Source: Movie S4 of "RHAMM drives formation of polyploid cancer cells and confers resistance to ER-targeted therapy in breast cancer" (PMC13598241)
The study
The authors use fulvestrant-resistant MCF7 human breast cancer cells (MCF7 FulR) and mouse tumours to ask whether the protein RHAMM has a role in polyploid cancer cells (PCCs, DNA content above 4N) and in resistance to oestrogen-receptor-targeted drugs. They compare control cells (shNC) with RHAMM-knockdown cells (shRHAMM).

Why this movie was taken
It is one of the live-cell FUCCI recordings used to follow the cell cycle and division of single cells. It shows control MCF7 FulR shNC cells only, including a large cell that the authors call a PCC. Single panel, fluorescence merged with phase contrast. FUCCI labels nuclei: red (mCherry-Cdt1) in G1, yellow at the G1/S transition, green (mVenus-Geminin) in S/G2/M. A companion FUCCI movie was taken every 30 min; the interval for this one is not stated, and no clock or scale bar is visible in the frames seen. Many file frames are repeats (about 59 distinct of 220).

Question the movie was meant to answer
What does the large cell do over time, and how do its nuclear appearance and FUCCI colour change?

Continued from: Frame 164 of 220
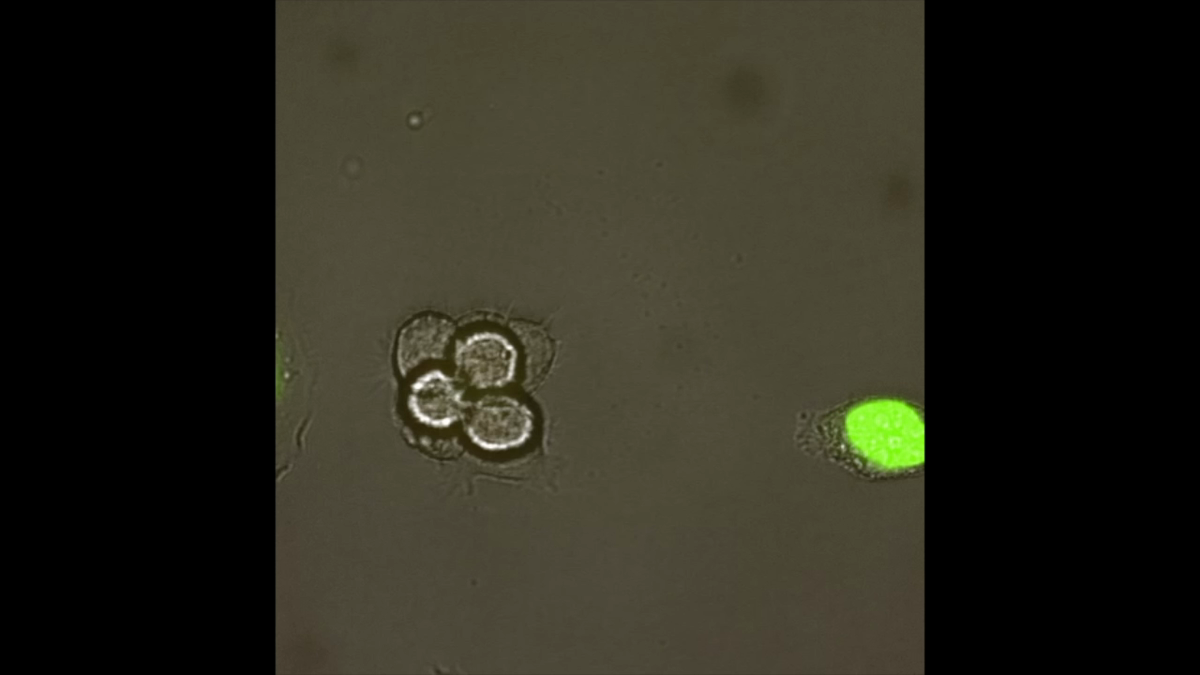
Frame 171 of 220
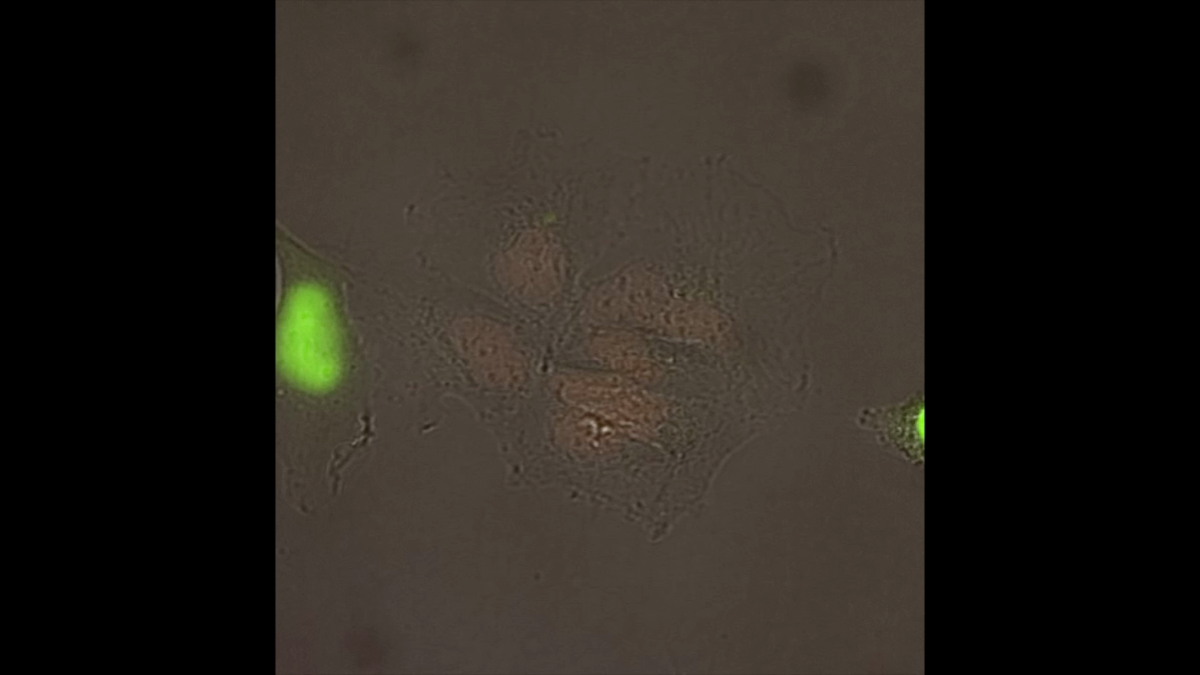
The lobes have survived the multipolar division and returned to G1. They flatten over the substrate one after another: most have spread while one is still rounded and refractile, and then it flattens too. As adhesions and lamellipodia re-form, about six or seven nuclear profiles become visible. All carry weak Cdt1 reporter and no clear nuclear Geminin, as expected once APC/C has cleared Geminin and Cdt1 is rebuilding. Re-spreading with intact nuclei makes the earlier death alternative unlikely.

Cytokinesis may be only partly successful. Two nuclei on one side appear to sit in their own cytoplasm, and narrow clefts converge on a central dark spot, possibly a shared midbody remnant. The other nuclei are crowded together within a broad common outline, where lines between them could be cell borders or folds. Some daughters may therefore still be joined or multinucleated. Their DNA content is unknown.

Both neighbours keep Geminin, so this reset belongs to the divided cell.

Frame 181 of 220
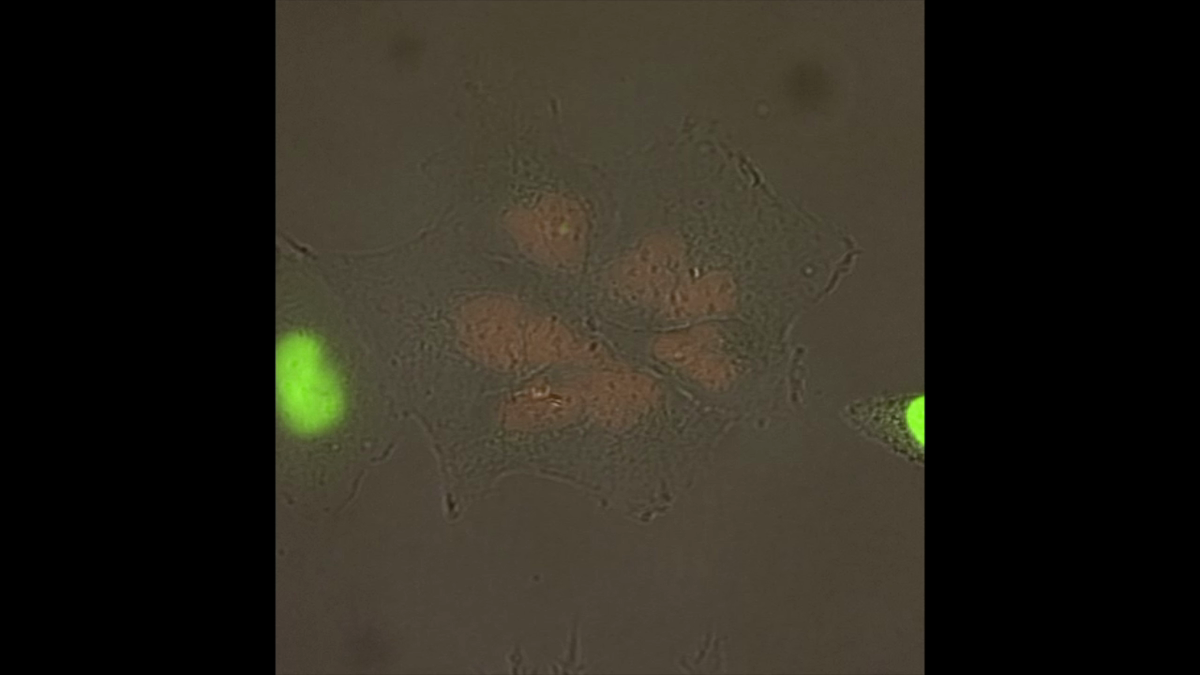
The daughters are settling into G1 as a flat, cohesive cluster. Cdt1 reporter strengthens modestly in every nuclear profile, with no clear nuclear Geminin, as expected while APC/C-Cdh1 stays active and Cdt1 is rebuilt. The similar levels could mean shared cytoplasm, but daughters of one mitosis would match anyway.

The nuclei spread apart and regroup, and the boundaries between some daughters become clearer. One nucleus is set off by its own cleft, and a sharp line now divides a touching pair from the two-lobed nucleus beside it, which has moved away from the crowded group. This supports at least partial cytokinesis. However, one nucleus that seemed to sit in its own cytoplasm, on the side away from the elongated neighbour, now lies against a second one with no obvious border between them. Either that reading was wrong or the furrow between them has regressed. Several daughters are probably binucleate or have lobed nuclei.

Lamellipodia extend the cluster to meet the Geminin-positive cell on that side, the opposite neighbour, and the margin bows inward between anchored points, suggesting renewed adhesion and actomyosin tension. The elongated neighbour stays on the other flank, only partly in view. Both remain Geminin-positive and undivided.

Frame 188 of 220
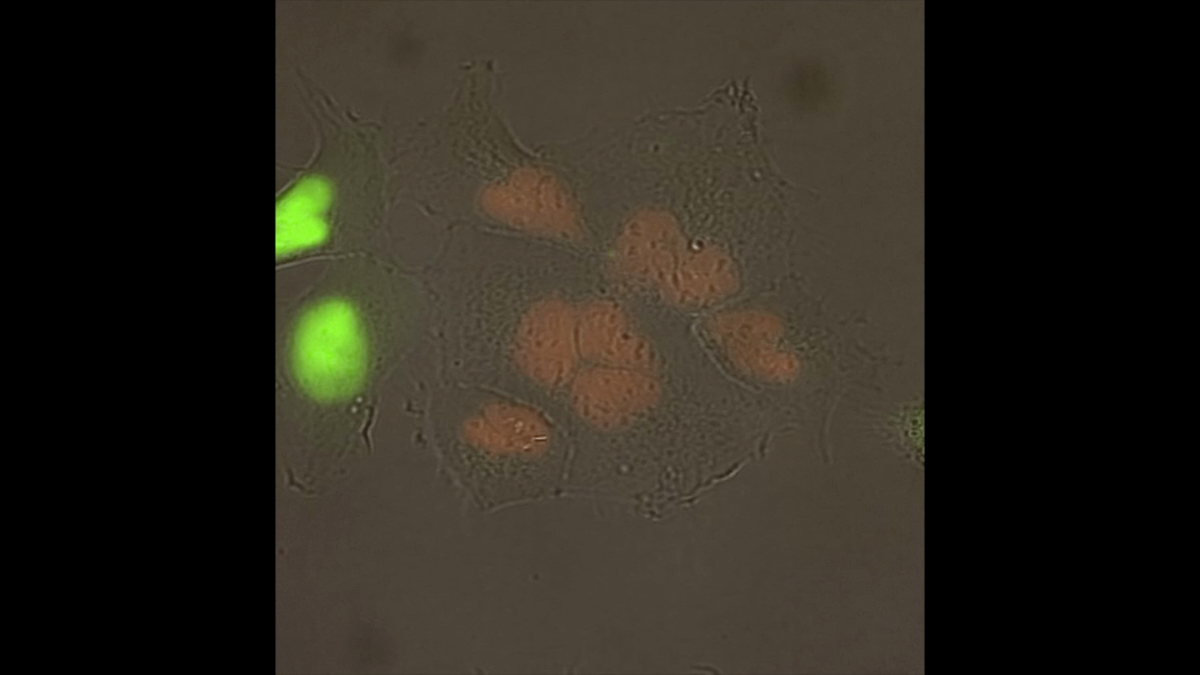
The multipolar division has produced several distinct daughters, but part of the cluster stays multinucleated. Clear borders now set off three outer daughters, each with one nucleus that may be lobed. A curved border separates the nucleus with refractile granules from the one it touched before, so the missing border there did not mean a shared cytoplasm. In the centre, the released nucleus joins two others in a tight trio with only thin lines between them, and no cell border runs out from those lines through the surrounding cytoplasm. This is probably one trinucleate territory, left when furrows between some chromosome sets failed or regressed. The largest, two-lobed nucleus lies next to it, and no continuous border can be followed between them, so they may also share a cytoplasm.

Cdt1 reporter brightens steadily in all daughters, by about half, and nuclear Geminin stays absent, so G1 continues. The daughters also move apart at the edges: one pulls its cytoplasm into a long protrusion, and another ruffles strongly at its outer margin. Thin bridges could still link them.

A second Geminin-positive cell, with a lobed nucleus, moves in beside the opposite neighbour. It comes from outside the view: a division would have cleared Geminin. The elongated neighbour withdraws until only its leading edge remains in view.

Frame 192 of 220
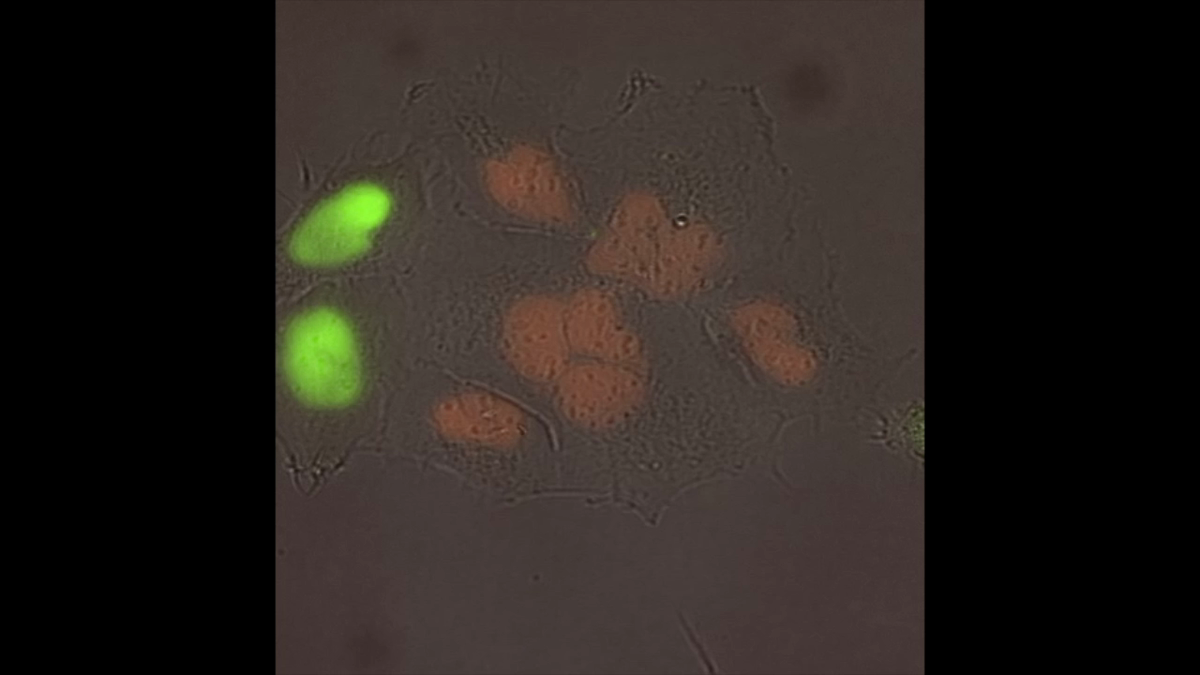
The daughters remain in G1 and keep spreading without separating into isolated cells. Cdt1 reporter persists in every nucleus at about the same level and nuclear Geminin stays absent, so APC/C-Cdh1 probably remains active; the overall background shifts too, so small intensity changes say little.

The daughter with the long protrusion replaces it with a broad, ruffled lamellipodium, probably as branched actin pushes out a wider front. The lower margin of the cluster instead bows inward between anchored points, which suggests contractile tension. The three nuclei of the probable trinucleate daughter shift together and keep their thin dividing lines, supporting a shared cytoplasm. The granule-marked daughter slides outward while its curved border persists, so it behaves as a separate cell. The largest lobed nucleus becomes more compact and its cleft fades, which could be overlap or reshaping rather than fusion.

The second Geminin-positive cell moves fully into view, and the gap between these neighbours and the cluster closes. Both neighbours stay undivided, so contact has not matched their cycle states.

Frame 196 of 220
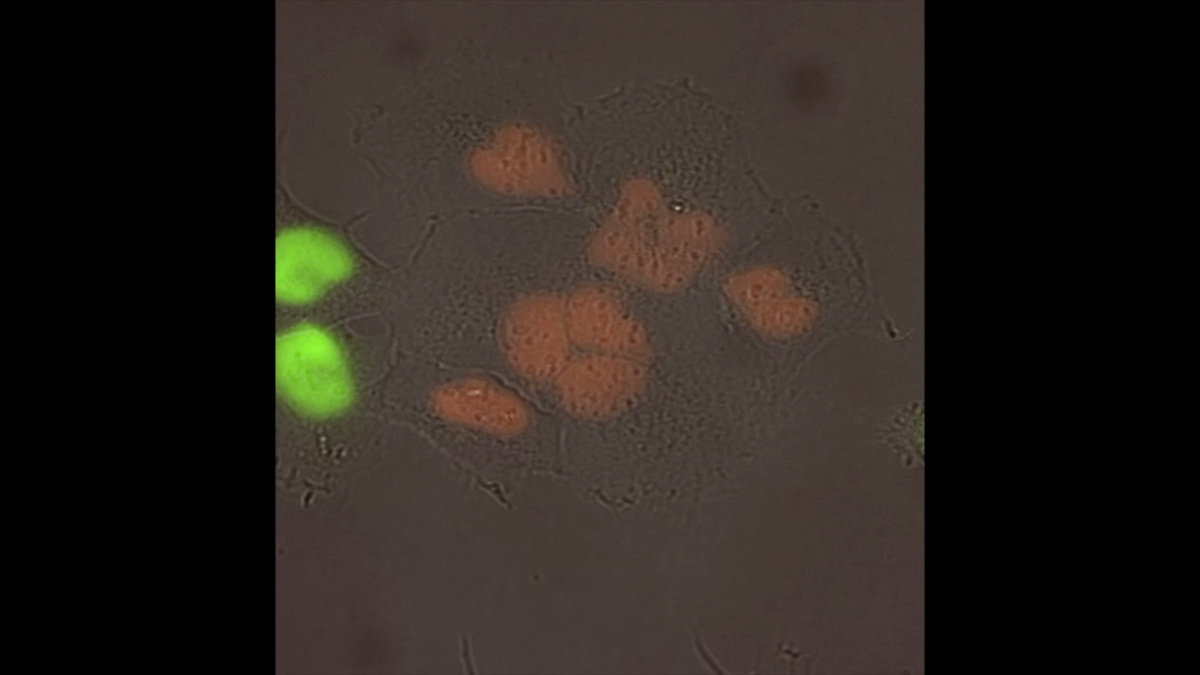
The daughters stay in G1 while the sheet reshapes into more distinct cells. Cdt1 reporter brightens by about a fifth in every nucleus and nuclear Geminin remains absent, so Cdt1 is still accumulating, with no sign of S-phase entry.

The outermost daughters spread away from the centre. The upper one extends a thin lamella, while the daughter with paired lobes now shows its own ruffled front and a drawn-out corner, probably actin protrusion balanced by adhesion and contractile tension. A border now runs from the granule-marked nucleus toward the free margin, strengthening the case that this daughter is separate. The probable trinucleate daughter keeps its three nuclei tightly packed in one broad cytoplasm. The largest nucleus reopens its cleft, so the earlier fading was reversible reshaping or overlap, not fusion.

The Geminin-positive neighbours draw back, reopening gaps crossed by thin strands, so adhesion to the cluster is partial and dynamic. Their nuclei stay intact and undivided.

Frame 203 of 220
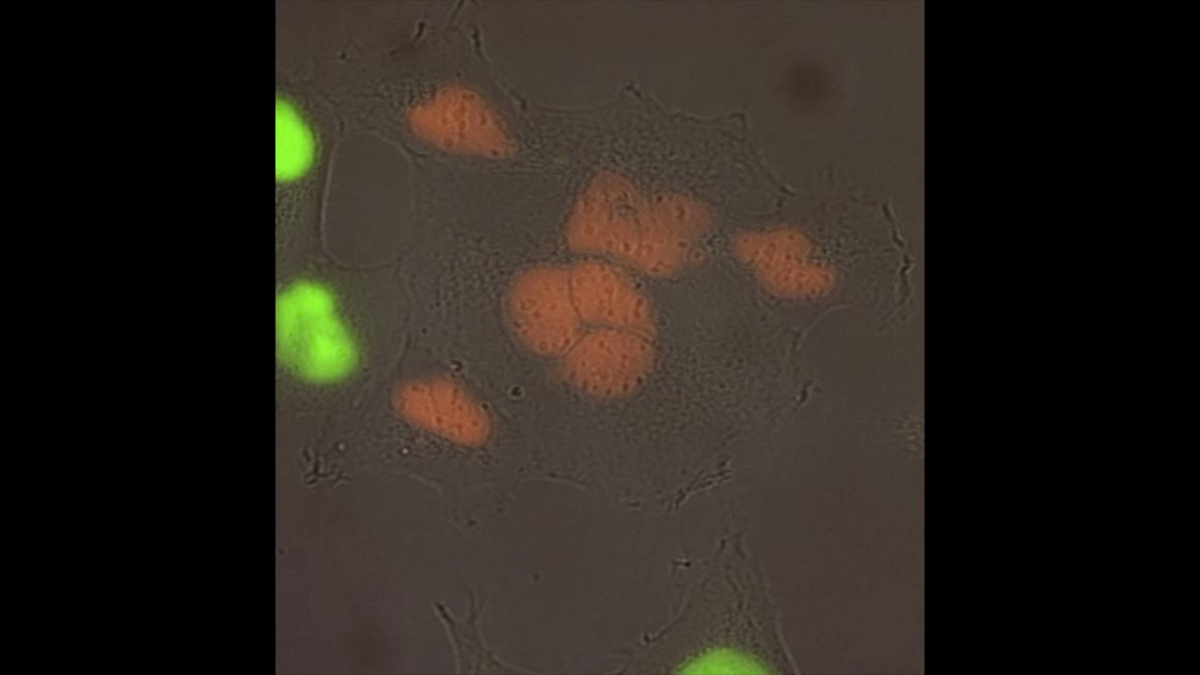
The daughters stay in G1 and continue building up Cdt1 while the outer ones pull away from the centre. Cdt1 reporter rises by about a quarter to a third in the nuclei without an increase in nuclear area, and nuclear Geminin stays absent, so the ligase that removes Cdt1 at S-phase entry is still inactive. The upper daughter's nucleus stretches into a teardrop as its cytoplasm extends toward a Geminin-positive neighbour, probably through actin protrusion and traction on new adhesions. A rounded, smooth-edged gap opens between the neighbours and the cluster, then narrows as these cells bridge around it, so they meet at their edges without closing into a sheet.

The lower daughter's nucleus moves clear of the trio, which remains tightly packed with its thin lines, further supporting separate cells. The border between them fades in the latest step, probably because thin lamellae overlap, since the nuclei are moving apart. The refractile granules no longer mark that nucleus, so they were probably vesicles lying over it. The largest nucleus reshapes again, its upper cleft filling in.

A third Geminin-positive cell extends from below toward the cluster, but the daughters remain in G1.

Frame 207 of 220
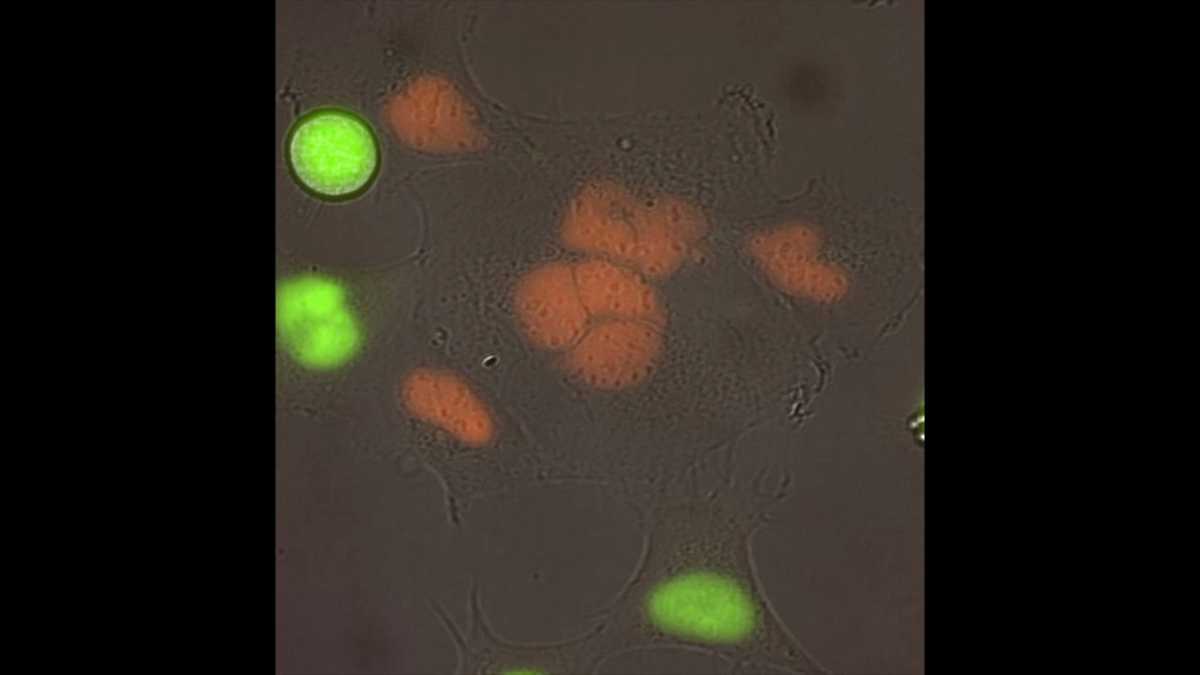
One neighbour has probably entered mitosis, while the large cell's daughters remain in G1. Within one recorded step, the later of the two Geminin-positive cells to arrive on the side opposite the elongated neighbour rounds into a smooth sphere beside the upper daughter. Geminin reporter fills the sphere and no nuclear border remains, consistent with envelope breakdown. The signal is still high, so APC/C has probably not begun clearing it. Fine strands below the sphere look like retraction fibres, and the gap beneath it widens as its cytoplasm withdraws. Its S-phase entry happened out of view, so the length of its S/G2 cannot be compared with the large cell's.

The opposite neighbour, whose nucleus now looks lobed, stays in interphase. On the other flank, where only the edge of the elongated neighbour's cytoplasm had remained, a refractile body appears, so that cell may be rounding or detaching. The third Geminin-positive cell advances and meets the cluster's lower margin across a broad front.

All daughters keep Cdt1, slightly brighter, without nuclear Geminin. The outer paired-lobe daughter moves farther away, while the trio keeps its arrangement, still fitting one trinucleate territory.

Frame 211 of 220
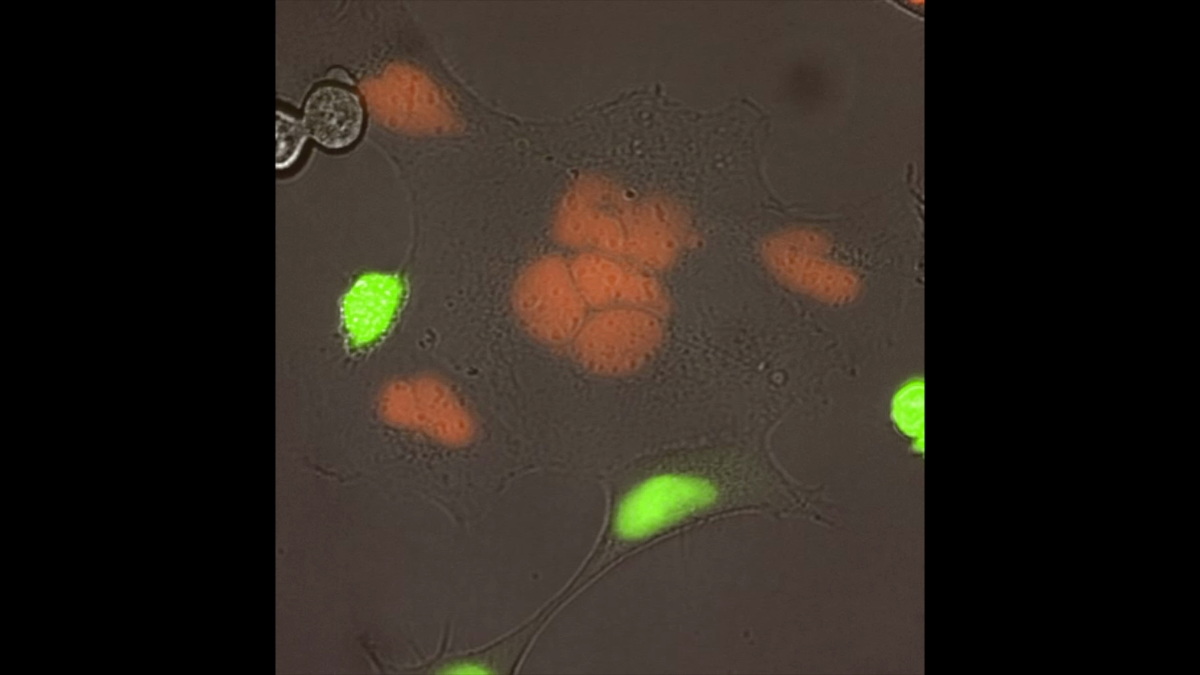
The rounded neighbour has probably divided while the large cell's daughters remain in G1. Within one recorded step its Geminin reporter disappears and the sphere becomes at least two round, refractile bodies joined by a narrow neck, as expected when APC/C destroys Geminin around anaphase and a furrow cuts the cell. This looks like ordinary two-way cleavage, unlike the large cell's, but part of it lies out of view. It supports the earlier reading that this cell was in mitosis.

The opposite neighbour, which had touched the cluster since soon after the multipolar division, collapses into a small, granular, Geminin-filled body with a beaded edge. It could be rounding for mitosis, but the irregular, rough outline also fits dying detachment, so its fate is open. Its withdrawal widens the gap beside the cluster. On the other flank, a compact, granular, Geminin-filled body comes into view where the elongated neighbour's edge had been. It is probably that cell, now contracted and perhaps dying, although its nucleus was out of view just before.

The third Geminin-positive cell crawls along the cluster's margin, its nucleus stretching and its tail thinning. The daughters' Cdt1 brightens a little more without nuclear Geminin; the outer ones edge farther out while the trio stays packed.

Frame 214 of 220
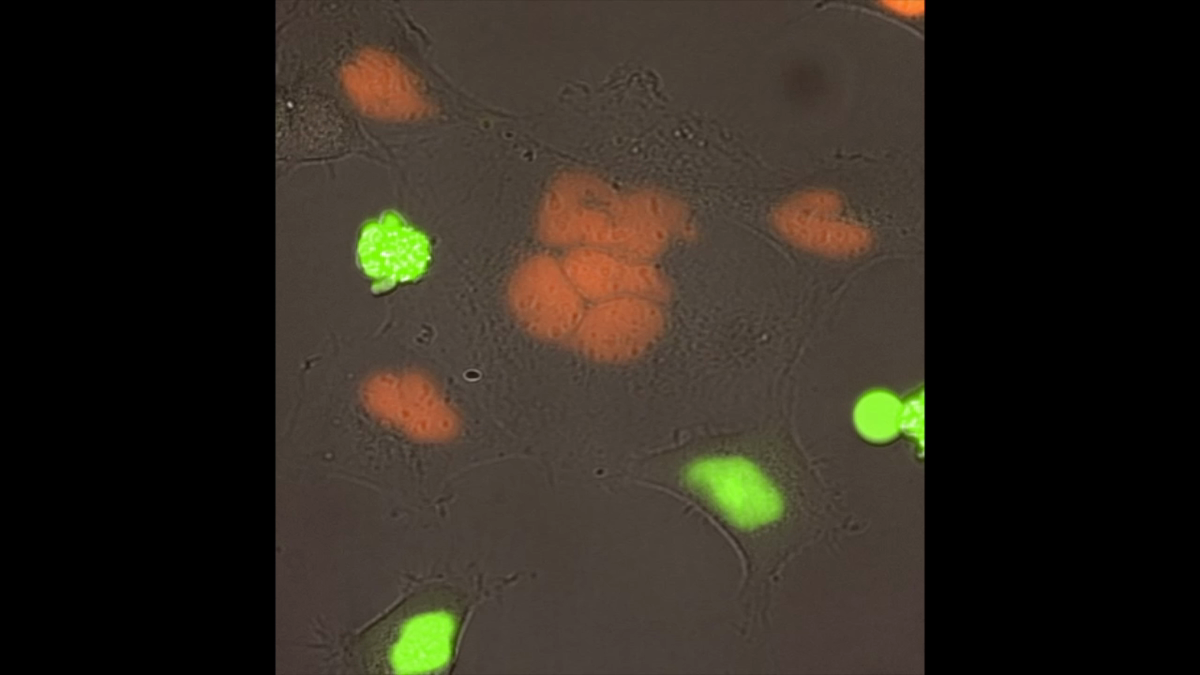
The large cell's daughters remain in G1, with Cdt1 reporter brighter again, while a neighbour that stayed Geminin-positive is probably dying. The compact body of the opposite neighbour is now knobbly and coarsely granular, with blunt blebs bulging from its surface. Geminin reporter still fills it, so it has not gone through a normal mitotic exit. This favours death, probably apoptosis with actomyosin-driven blebbing, over the mitotic rounding I left open. On the other flank, the Geminin-filled body now carries a smooth, evenly filled sphere, probably a large bleb of a second dying cell. Its place fits the elongated neighbour, which would then have died without a visible division, but that cell's nucleus was out of view for several images, so the identity is only probable.

The neighbour that divided settles instead: flat, granular cytoplasm now lies where its refractile bodies were, with no visible FUCCI signal, as expected in early G1 before Cdt1 rebuilds. This supports completed mitosis.

The third Geminin-positive cell releases its long tail and advances along the margin. All daughters keep Cdt1 without nuclear Geminin. The outer ones spread farther, a curved border shows beside the rightmost daughter, and the trio stays packed.

